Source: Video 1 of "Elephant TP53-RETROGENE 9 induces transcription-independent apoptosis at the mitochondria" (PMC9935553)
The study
Elephants carry about 20 extra TP53 copies (retrogenes). One, TP53-R9, encodes a short p53 protein of 180 amino acids, cut off within the DNA-binding domain and lacking the nuclear localization signals and tetramerization domain. The authors express it in human cancer cells, mainly U2OS osteosarcoma cells with their own TP53 knocked out, and ask what it does there.

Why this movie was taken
To follow the tagged protein over time in living cells. Red is mCherry fused to p53-R9, so it reports where the fusion protein is and how much is present. This is the red channel alone, in a single panel; a companion movie shows a green mitochondrial dye and another the merge. No nuclear or death marker is shown here. Incucyte live-cell imaging; the printed clock runs from 0 h to 1 d 19 h (43 h), about 1 h per frame judging by the frame count. No scale bar is visible in the frames seen. The movie legend does not name the cell line; U2OS TP53−/− is inferred from the text.

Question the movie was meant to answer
Where is the tagged protein within the cells, and do its distribution and brightness, and the shape of the cells, change over time?

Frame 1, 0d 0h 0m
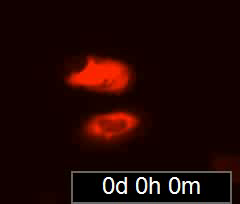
These are human cancer cells, probably TP53-null U2OS, expressing an elephant p53 fragment fused to mCherry. Full-length p53 normally enters the nucleus, binds DNA as a tetramer and switches on arrest and death genes; in other work, p53 can also act at mitochondria, through BCL-2 family proteins, to trigger apoptosis. p53-R9 lacks the import signals, the tetramerization domain and part of the DNA-binding domain, so it is unlikely to work as a conventional transcription factor. The experiment asks where such a fragment goes and what becomes of cells carrying it.

At the start, two neighbouring cells already hold plenty of the fusion. In the dimmer one, p53-R9 fills a cytoplasmic ring around an oval, weaker centre, probably the nucleus, though no nuclear marker confirms it. That fits a protein without import signals; the remaining central signal could be cytoplasm above and below the nucleus or a little fusion diffusing in. The ring is uneven, but mitochondrial binding cannot be judged from this channel. The brighter cell has more fusion, but its signal looks saturated, hiding any nuclear boundary. It extends two pointed processes, suggesting it is still attached and spread, and neither cell is rounded or fragmented.

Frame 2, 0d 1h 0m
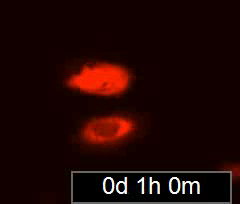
The brighter cell is remodelling its edge: over this hour it draws one of its two processes back to a small nub, and the notch between them becomes shallower, while the other process keeps its reach. Turnover of actin and adhesions probably drives this. Crawling cells routinely retract protrusions, so one shortened process does not yet show that p53-R9 is harming the cell. Its signal remains saturated, so any further build-up of fusion would go unseen.

In the dimmer cell, p53-R9 still surrounds the weaker oval, whose outline is now clearer. Persistence of this pattern supports cytoplasmic retention, with little net entry into the probable nucleus. The thickest, strongest part of the ring now lies at one end of the cell, probably because the cell changed shape and shifted cytoplasm there; recruitment to clustered organelles is possible but cannot be tested here. Neither cell has rounded up or broken apart.

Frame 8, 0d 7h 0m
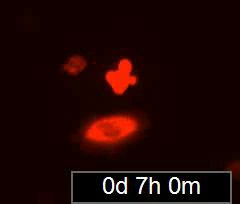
The brighter cell appears to be dying by apoptosis. It stays spread, only reshaping its edge, until 6 h, then within one hour collapses into a small mass with rounded lobes. Mitotic rounding would usually give a smoother ball. In other apoptotic cells, caspases cleave ROCK1, driving actomyosin contraction and blebbing; that probably happens here, though no death marker is shown. The shrunken cell keeps intense p53-R9 signal, arguing against gross membrane rupture so far. High fusion load before collapse fits toxicity, but one cell cannot prove it.

A dim round body beside its tapered end is visible from 5 h, before the collapse, and remains as the cell pulls away; it may be a shed fragment or another cell.

The neighbour stays spread while its ring strengthens, probably because p53-R9 is being made faster than it is degraded. Its weaker central oval looks smaller, perhaps because thicker, brighter cytoplasm overlaps the nucleus; p53-R9 still appears mainly cytoplasmic.

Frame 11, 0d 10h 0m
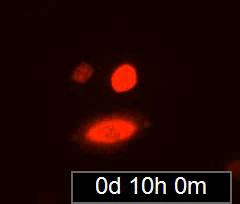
The collapsed cell has finished its violent reshaping: by 8 h it has drawn in its lobes and become a smooth, compact ovoid, and it barely changes through 10 h. Blebs probably retracted as actomyosin contraction subsided. This smoother shape makes mitotic rounding harder to dismiss by outline alone, but the earlier lobed collapse and the lack of division or respreading still favour apoptosis. The cell's retained p53-R9 signal suggests that its membrane still holds large proteins, although saturation would hide a partial leak.

In the neighbour, the weaker oval is clear and larger again at 8 h, so its apparent shrinkage at 7 h was not a lasting trend. From 9 h, p53-R9 signal nearly fills it while the cell stays spread. Continued accumulation, thicker cytoplasm over the nucleus, or some nuclear entry could each explain this; near-saturation prevents a choice. The dim round body drifts while staying intact, so it is probably loosely attached.

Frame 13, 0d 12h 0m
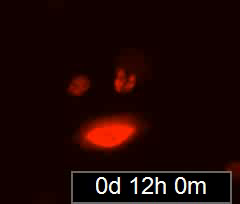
The collapsed cell has now lost its membrane barrier, probably by secondary necrosis, the usual end of apoptosis in culture when no phagocyte clears the corpse. Between 10 h and 11 h most of its p53-R9 disappears, and a faint, smooth balloon swells from one side; by 12 h the balloon has almost faded. In other dying cells, caspase-cleaved gasdermin E can permeabilize the membrane (PMC5216131) and NINJ1 can rupture it (PMC10657445); either may act here. Soluble fusion probably leaked out, while the dimmer lobes left behind hold protein that is aggregated or bound to cell remnants. In the companion movie the mitochondrial dye also drops in this hour but stays in those lobes and not in the balloon, so mitochondria are probably among the remnants; overlap alone does not show binding. This outcome makes mitotic rounding very unlikely.

The neighbour stays spread. Its weaker oval is clear again at 11 h, then filled at 12 h, so the filling at 9 to 10 h was not steady nuclear entry. The mitochondrial dye also brightens over the oval at 12 h, as changing cell thickness or focus would make it do, and nuclear entry of p53-R9 would not. The dim round body resembles the new remnant, and may itself be debris from an earlier death.

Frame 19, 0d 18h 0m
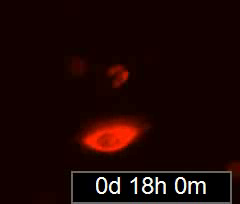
The surviving cell keeps p53-R9 mainly in its cytoplasm and shows no sign yet of following its neighbour into death. It stays spread and tapered, and the weaker oval reappears at 13 h and persists, blurring only at 16 h. That supports changing cell thickness or focus, not steady nuclear entry, as the cause of the earlier filling. Eleven hours after its neighbour collapsed, it is still intact despite heavy expression, so any toxicity must vary in timing between cells; saturation prevents comparing their doses.

The dead cell's faint balloon fades away by about 16 h, probably as the last soluble fusion disperses. Its C-shaped remnant still holds p53-R9, which levels off from 16 h, and turns and drifts as one piece; this fits insoluble or trapped protein in a loosely attached corpse. The separate round body stays visible to 15 h, then loses most of its signal within an hour and is barely detectable by 18 h. In the companion movie it keeps a sharp mitochondrial dye signal through that hour, so it did not float out of focus. It is probably another dying cell or large fragment whose membrane ruptured, letting its soluble p53-R9 escape.

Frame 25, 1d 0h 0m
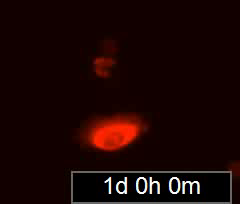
The surviving cell holds steady until 23 h, then begins to draw itself in. Within the last hour its rounded end retracts toward the cell body, leaving it shorter and blunter, and the weaker oval becomes smaller and less distinct. Weakened adhesion and actomyosin contraction probably thicken the cytoplasm, placing more p53-R9 over the probable nucleus. This might precede collapse, but it is modest, about a tenth of the cell's length, and the cell has no blebs, so ordinary edge retraction remains possible. Before this, p53-R9 stayed mainly around the oval, again giving no sign of sustained nuclear entry.

The dead neighbour's remnant keeps its curved shape while turning and drifting, and its total p53-R9 signal falls only slightly, by about 15%. Most of what remains is therefore probably trapped or insoluble; a little may be leaching out or being degraded, though bleaching or defocus could contribute. The faint round body has not dispersed after losing most of its fusion: it drifts in and ends up beside the remnant, consistent with a loose corpse.

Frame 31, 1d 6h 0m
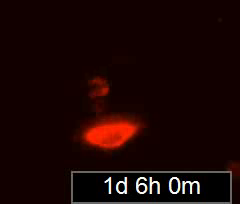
The surviving cell recovers from its retraction: within an hour its blunt end extends again, and by 2 h into the second day it is once more spread and tapered. The shortening at 24 h was therefore ordinary edge remodelling, not the start of collapse. p53-R9 stays strong around the weaker oval through 5 h, again fitting a mainly cytoplasmic protein. At 6 h the oval nearly fills, but similar filling has reversed before, so thicker overlying cytoplasm or focus remains likelier than nuclear entry. The cell has now outlived its neighbour's collapse by 23 h.

The dead cell's C-shaped remnant turns through roughly half a circle, and the dim round body swings around with it, from its far side to the side facing the survivor. Such joint rotation suggests the two are stuck together, so the body is no longer independently drifting debris. Medium movement probably turns this loosely anchored corpse. It drifts closer to the survivor, but no engulfment is visible.

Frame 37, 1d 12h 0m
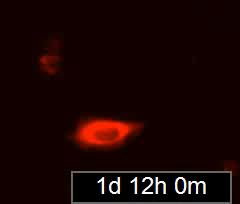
The surviving cell keeps p53-R9 mainly in its cytoplasm and remains spread and tapered, now 29 h after its neighbour collapsed. The weaker oval is still partly filled, most of all at 8 h, then re-emerges from 9 h and is sharply ringed by 12 h. This reversal again argues against lasting nuclear build-up. The cell has probably flattened, leaving less cytoplasm over the nucleus. Its summed signal is also about a tenth lower than around the start of this interval, so a modest fall in fusion level may contribute; better focus or export of protein that had entered could as well. With no lasting retraction or blebbing, high expression has still not visibly committed this cell to death.

The dead cell's remnant and the dim body make another half-turn, the body passing from the side facing the survivor to the far side. The opening of the C turns with it through 11 h, strengthening the view that they are joined. The pair also moves away from the survivor, so its earlier approach did not lead to stable attachment or engulfment. In the companion movie the pair meets a third rounded body that carries mitochondrial dye but no detectable p53-R9. The remnant's own p53-R9 falls by roughly a quarter, probably through slow leaching or degradation, with bleaching still possible; its dye stays bright, making defocus less likely.

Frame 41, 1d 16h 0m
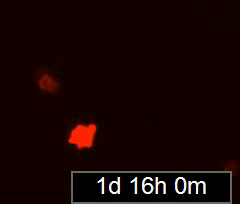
The survivor now appears to be dying by apoptosis, 33 h after its neighbour collapsed. It stays spread through 15 h, with p53-R9 clearly ringing the weaker oval, then within one hour pulls in its tapered end and shrinks to a compact, knobbly mass near its rounded end. As with the first cell, this lobed outline favours caspase-driven actomyosin contraction and blebbing over mitotic rounding, although no death marker confirms it.

No visible nuclear build-up precedes the collapse, which fits a cytoplasmic trigger, possibly at mitochondria, but does not show one. The stronger signal probably reflects existing fusion packed into a thicker body rather than a burst of synthesis, and its retention argues against gross membrane rupture so far. The same abrupt end in both cells fits toxicity, but there is no control without p53-R9 here, and the companion movie shows other rounded, probably dead bodies that carry mitochondrial dye but no detectable fusion.

The older remnant drifts back toward this cell and looks more compact, with little further loss of p53-R9. The attached body stays with it as a faint extension on the side away from the survivor, so the pair is still joined.

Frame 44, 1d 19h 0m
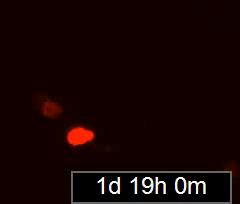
The second cell is completing the same death programme as the first, but more slowly. After collapsing at 16 h on day two, it draws in most of its knobs within an hour, keeps one broad lobe and a small point through 18 h, and is a smooth, pear-shaped body by 19 h. The first cell smoothed within about an hour. Blebs probably retract as actomyosin contraction wanes. With no division or respreading over three hours, apoptosis remains likelier than mitosis, though mitotic arrest is not formally excluded.

The cell still holds intense p53-R9, so gross rupture is not evident. The first cell leaked about four hours after collapse, so the movie may simply end too early. A very faint speck beside this cell from 18 h may be a shed fragment.

The old remnant drifts closer without clear further fading, probably because its remaining p53-R9 is trapped or insoluble. Both strongly expressing cells collapsed. The second carried largely cytoplasmic fusion until the end; the first was too saturated to tell. The companion channel shows mitochondrial dye packed into the condensed mass with the fusion, but such overlap in a shrunken cell cannot show binding, and cause still needs controls.

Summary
Full-length p53 works mainly as a nuclear tetramer that activates genes, but in other work it can also trigger apoptosis at mitochondria by binding BCL-2 family proteins (PMC10353994). p53-R9 lacks the import signals and tetramerization domain. Where the cells are not saturated, it lies mainly in cytoplasm around a weaker oval, probably the nucleus; the mitochondrial dye in the companion movie spares the same oval.

Two strongly expressing cells, probably U2OS TP53−/−, die at different times. The initially brighter cell collapses into lobes between 6 and 7 h, is smooth by 8 h, and loses most of its fusion between 10 and 11 h, as expected when apoptosis ends in secondary necrosis. Its remnant drifts, dims mainly before 16 h, and keeps some protein to the end. A smaller, dimmer body loses most of its fusion between 15 and 16 h while keeping mitochondrial dye, so it probably ruptured too.

The second cell accumulates p53-R9 over the first 8 to 10 h and stays spread. It retracts at 24 h and recovers by 1 d 2 h, so that retraction was reversible. It then collapses between 1 d 15 h and 1 d 16 h. At 1 d 19 h it is compact and still full of fusion. Apoptosis is the likeliest reading of both deaths.

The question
The movie answers this partly. The second cell holds p53-R9 mainly outside the probable nucleus at 0 h, 18 h and 1 d 12 h, with no lasting nuclear build-up before collapse. The fuller oval at 10 h reversed, and at 12 h the mitochondrial dye filled it too, so thickness or focus probably explains it. The first cell is too saturated to localize the protein.

Signal rises in the second cell by 10 h, then saturation hides much of any further change, though its summed signal is nearly a fifth lower over the last hours before collapse than around 1 d 4 h to 1 d 9 h. The first cell's signal falls sharply by 11 h. Shape changes clearly: both cells go from spread to compact (first cell, 0 to 10 h; second, 1 d 12 h to 1 d 19 h). The companion dye overlaps the fusion in the ring and in the corpses, but at this resolution that does not establish mitochondrial binding. Cell death type and causation by p53-R9 remain untested: there is no control here, and the companion shows rounded, probably dead bodies with no detectable fusion, which may never have expressed it or may have leaked it.

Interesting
1. The two collapses are 33 h apart, and the initially brighter cell goes first. Death might follow accumulated dose, or differ with BCL-2 family levels. The delay is certain; a dose link is weak from two cells, and the second cell's signal was, if anything, falling before it died. Unsaturated tracking of many cells with a caspase reporter, beside mCherry-only controls, would test it.

2. The probable nucleus stays weaker for about 39 h, although the fusion should be near 47 kDa, where passive nuclear entry is slow but possible (PMC9437005). The paper's confocal movies support exclusion: GFP-p53-R9 surrounds a stained nucleus, and mCherry-p53-R9 leaves a central gap that mCherry alone largely fills. Cytoplasmic binding, active export or size might hold it out. Leptomycin B to block export, FRAP to measure mobility, and an inert fusion of equal size would separate these.

3. The first corpse keeps some p53-R9 for over 30 h after most has leaked. Corpses with dye alone show no red signal, so this is not dye bleed-through. The pool might be aggregated or bound to organelles, and it shares its lobes with mitochondrial dye. Retention is clear, but its cause is a guess, and mCherry itself resists degradation. Detergent fractionation and higher-resolution mitochondrial imaging, compared with lysed mCherry-only cells, would test it.

